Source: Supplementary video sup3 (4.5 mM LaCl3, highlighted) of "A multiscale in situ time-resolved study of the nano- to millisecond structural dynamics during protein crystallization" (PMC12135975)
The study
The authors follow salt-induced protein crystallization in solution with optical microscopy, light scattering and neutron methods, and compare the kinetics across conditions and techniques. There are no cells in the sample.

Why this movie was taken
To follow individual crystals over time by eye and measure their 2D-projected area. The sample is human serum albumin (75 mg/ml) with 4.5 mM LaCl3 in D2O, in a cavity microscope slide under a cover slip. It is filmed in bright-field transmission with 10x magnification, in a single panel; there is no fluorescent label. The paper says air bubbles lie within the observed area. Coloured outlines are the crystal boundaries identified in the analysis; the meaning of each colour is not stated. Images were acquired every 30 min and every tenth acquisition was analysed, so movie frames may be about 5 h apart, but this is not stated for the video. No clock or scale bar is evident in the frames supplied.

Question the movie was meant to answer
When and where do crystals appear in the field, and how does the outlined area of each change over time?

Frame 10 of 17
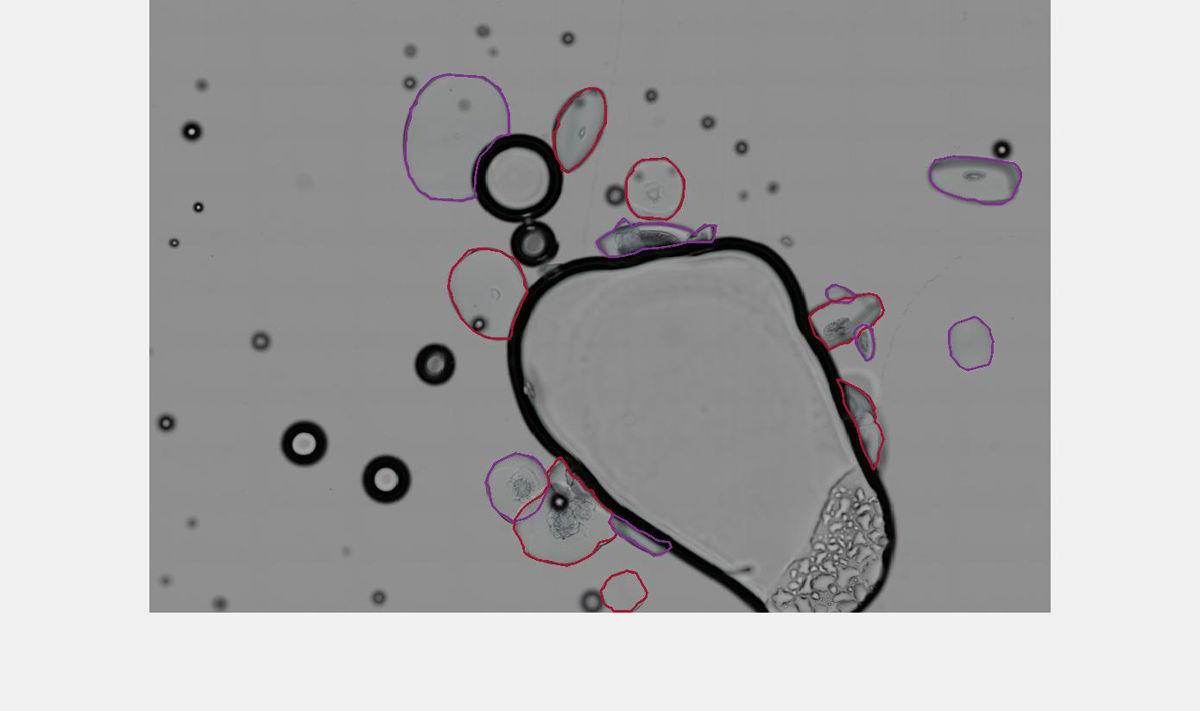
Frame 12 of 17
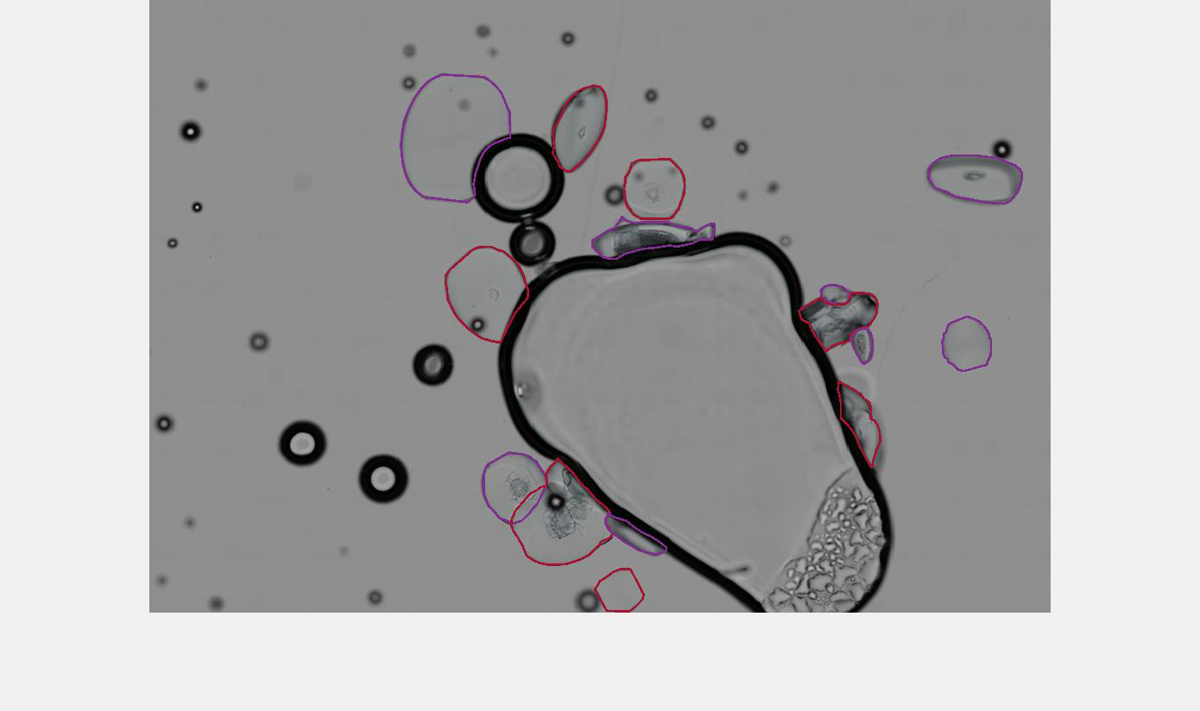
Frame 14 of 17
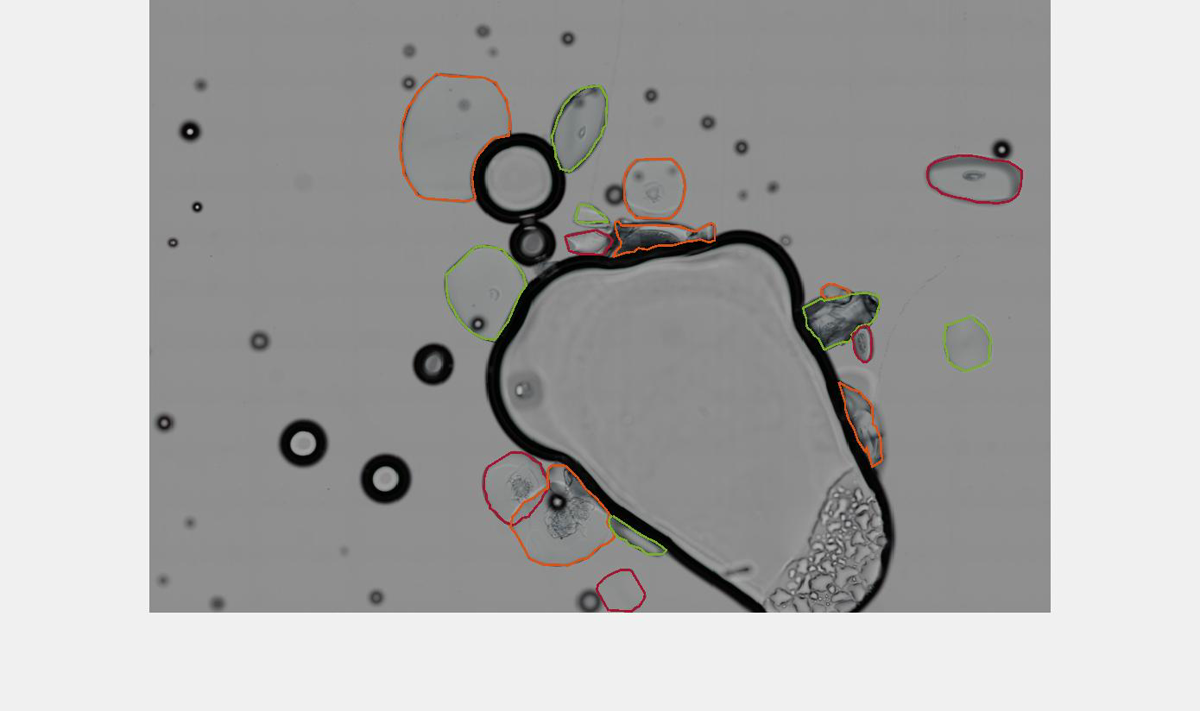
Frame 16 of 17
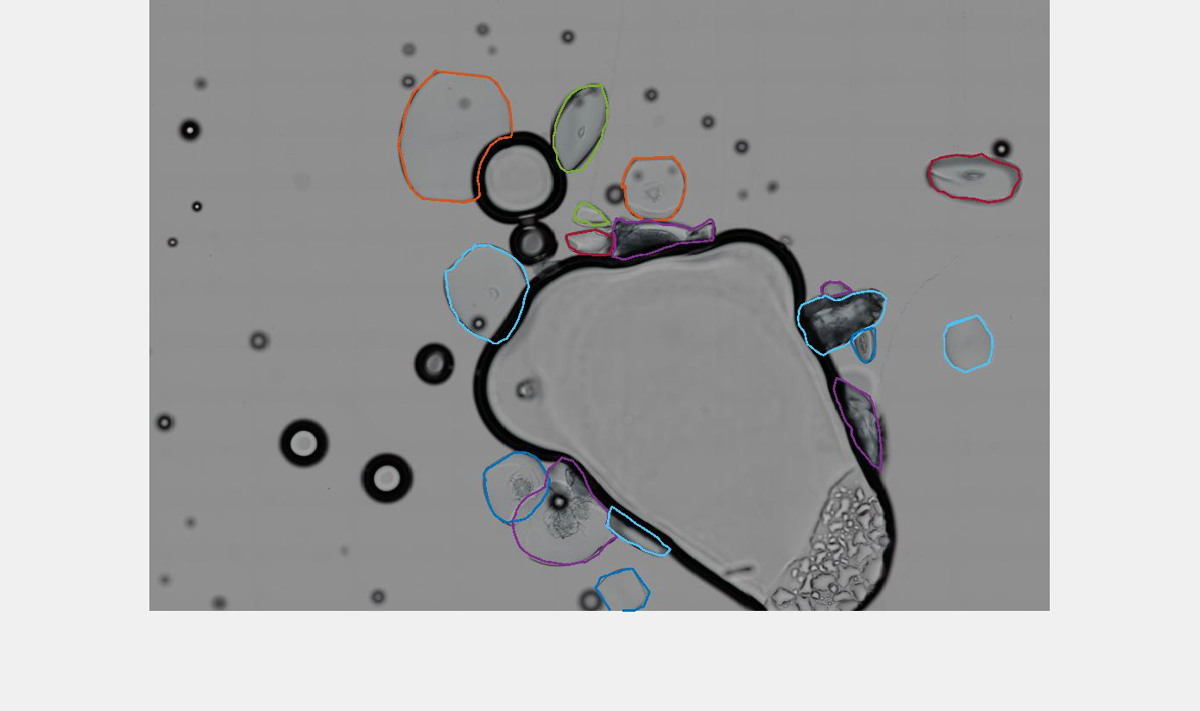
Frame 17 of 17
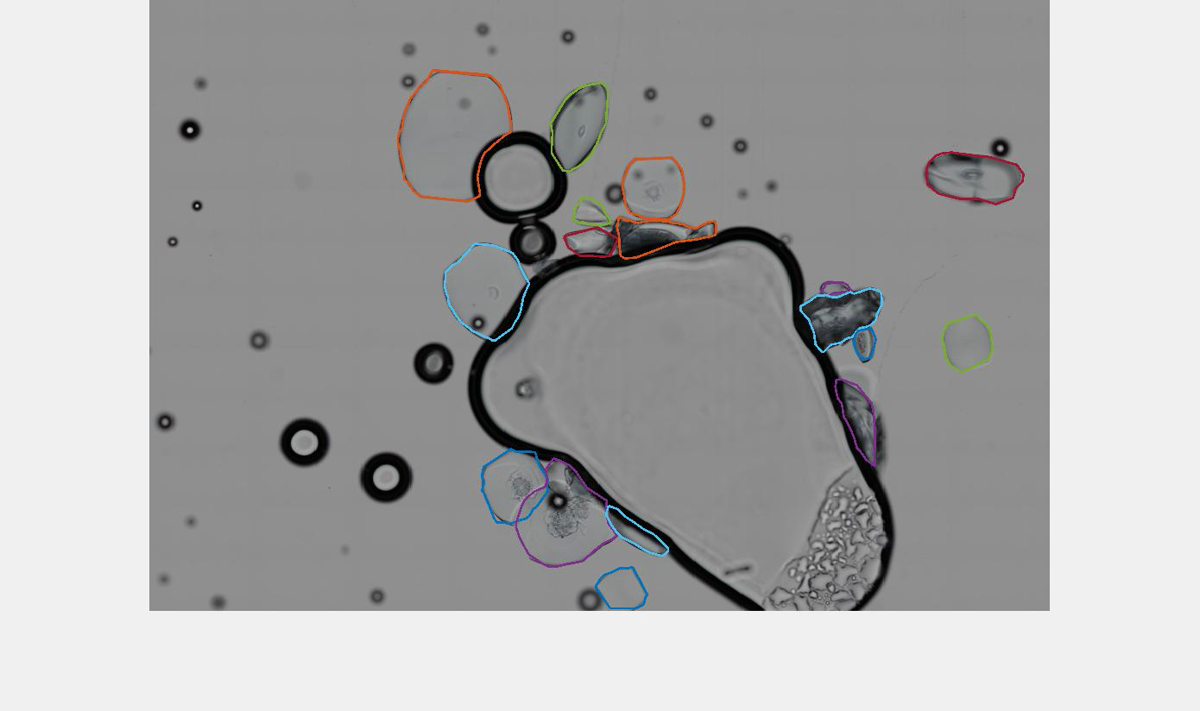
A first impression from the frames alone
Cracking is selective: narrow, dark or textured crystals fail while pale face-on plates stay intact. Seen: the upper far-flank crystal cracks by frame 11, the crest crystal breaks by frame 13, the lower far-flank crystal degrades over frames 13-16 and the elongated distant crystal cracks in frames 16-17. The largest, the isolated, the rounded one beyond the crest, the near-shoulder and the bottom-margin crystals show no visible cracks. This selectivity is not explained by the background. Inference: if the same plate habit is seen edge-on, plates spanning the gap between slide and cover slip may be loaded by a changing liquid layer, while plates lying flat are not. Alternatives are greater thickness, which stores more strain, or simply that cracks are invisible in thin face-on plates. It would offer one shared cause for damage near and far from the bubble.

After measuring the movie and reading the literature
Some albumin crystals crack; pale plates mostly survive
After fast growth ends, 4 of 8 narrow or dark albumin crystals cracked in one sample and 0 of 7 pale plates did, but in a second sample one rounded face-on plate cracked too, so the split is a tendency in 22 crystals with no tested cause.

Thickness, orientation and stress cannot be measured in these films, so no cause is tested here. What can be counted is who cracks, and when.

Human serum albumin crystals in this slide grow for about two days and slow down. Later some break. The first reader said narrow, dark or textured crystals crack while pale rounded plates do not. The named crystals do behave that way. As a general rule it is too strong: 4 of 8 narrow or dark crystals cracked, against 0 of 7 pale plates (p = 0.077).

The unannotated film shows the field every half hour. The upper far-flank crystal is intact at frame 122 and cracked at 123. The crest crystal cracks at 139-140 and has shed pieces by 149. The lower far-flank crystal deteriorates from about 140 and abruptly at 178-179. The elongated crystal cracks at 179-180 and 187-188. The damage persists, so it is not focus or drift. Four pale plates stay quiet in a change detector, although it is weak for the largest; three others give high values beside bubble edges and are judged intact by eye.

The second sample gives the useful counterexample. Two of three bubble-edge crystals crack, at 115-116 and 145-146, and so does one of four face-on plates, away from the main bubble. Pooled, 6 of 11 narrow or dark crystals and 1 of 11 face-on plates cracked (p = 0.063). Face-on plates are thus not immune, yet they did not crack as often, so the reader's own refuting result was not met.

The cracked plate was darker than other plates, which suggests thickness. But the plate overlapping it is equally dark and shows no clear crack, the cracked elongated crystal is as pale in its middle as the survivors, and a large dark leaf-shaped crystal stayed whole. Contact with the main bubble does almost as well as shape: 5 of 10 touching crystals cracked against 2 of 12 others. Shape, contact, size and darkness are not separable with 22 crystals.

The driver is inferred. Bubbles enlarge in both samples and the slides were not fully sealed, so slow water loss or H/D exchange may strain the crystals.

The paper prints the cracked crystals in Fig. 1(a) and Fig. S4; I found no comment on them in its text. The crest pieces are outlined as separate crystals, so a late-starting curve in Fig. 1(b) may be a fragment. Size-linked cracking is already known in lysozyme (PMC5050519). This is a modest new example.

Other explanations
1. Plates on edge loaded between slide and cover slip (first reader). Probability 0.12. For: 6 of 7 cracked crystals are narrow or elongated in projection. Against: 1 of 11 face-on plates cracked; 5 of 11 narrow or dark crystals did not; samples were in cavity slides, so spanning the gap is not established. Orientation untested. The reader's refuting result (face-on plates crack as often) was NOT obtained: 1/11 against 6/11.

2. Pushing by or attachment to the main bubble. Probability 0.2 as main cause. For: 5 of 7 cracked crystals touch it; across both samples 5 of 10 touching crystals cracked against 2 of 12 others (by-eye contact), nearly as good a predictor as shape. Against: two cracked crystals are away from it; near-shoulder plate, strip and sup4 crest crystal touch it and are intact; sup2 alone gives p = 0.28.

3. Cracks in pale plates present but invisible. Probability 0.1. For: detector insensitive in the largest plate. Against: injected lines found in small plates, a real face-on crack seen in sup4, and nothing at high gain.

4. Drift, focus or outline artefact: below 0.02 for the main events, which persist in the unannotated movie with detached pieces. Small shared peaks in intact crystals near 140 and 147 are probably stage or focus shifts.

The remainder is a mixture of these.

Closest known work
Nearest, opened in passages: PMC5050519, lysozyme crystals crack during cross-linking; crack ratio rises with growth time, ascribed to larger crystals with more stress and defects. Same: size-linked cracking from internal stress. Differs: chemical cross-linking, other protein. Left as new: only the timed cracking of seven HSA-LaCl3 crystals during undisturbed growth, and its uneven incidence.

PMC12576687 (opened in passages): cracking on fast solution exchange, prevented by gradual exchange. Differs: imposed change within minutes.

PMC6126552 (opened in passages): dehydration review naming cracking as an outcome; no selectivity by habit in the passages read.

PMC8985602 (not opened): vapour-diffusion dehydration. Banks et al. 2024, cited by the source, was not found.

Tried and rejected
Whole-field drift correction gave shared false peaks near 119, 141, 149 and 177; local registration reduced these but fails beside bubble edges. A robust z score failed its own control: upper far-flank, visibly cracked, 2.7; isolated plate, intact, 25.8. Median brightness did not separate cracked from intact crystals. Bubble contact gave no significant split in sup2. One bubble measure in a check (control small ring) returned the background and was discarded. Orientation and thickness could not be tested. Tool calls were used up, so nothing further could be run for this revision.

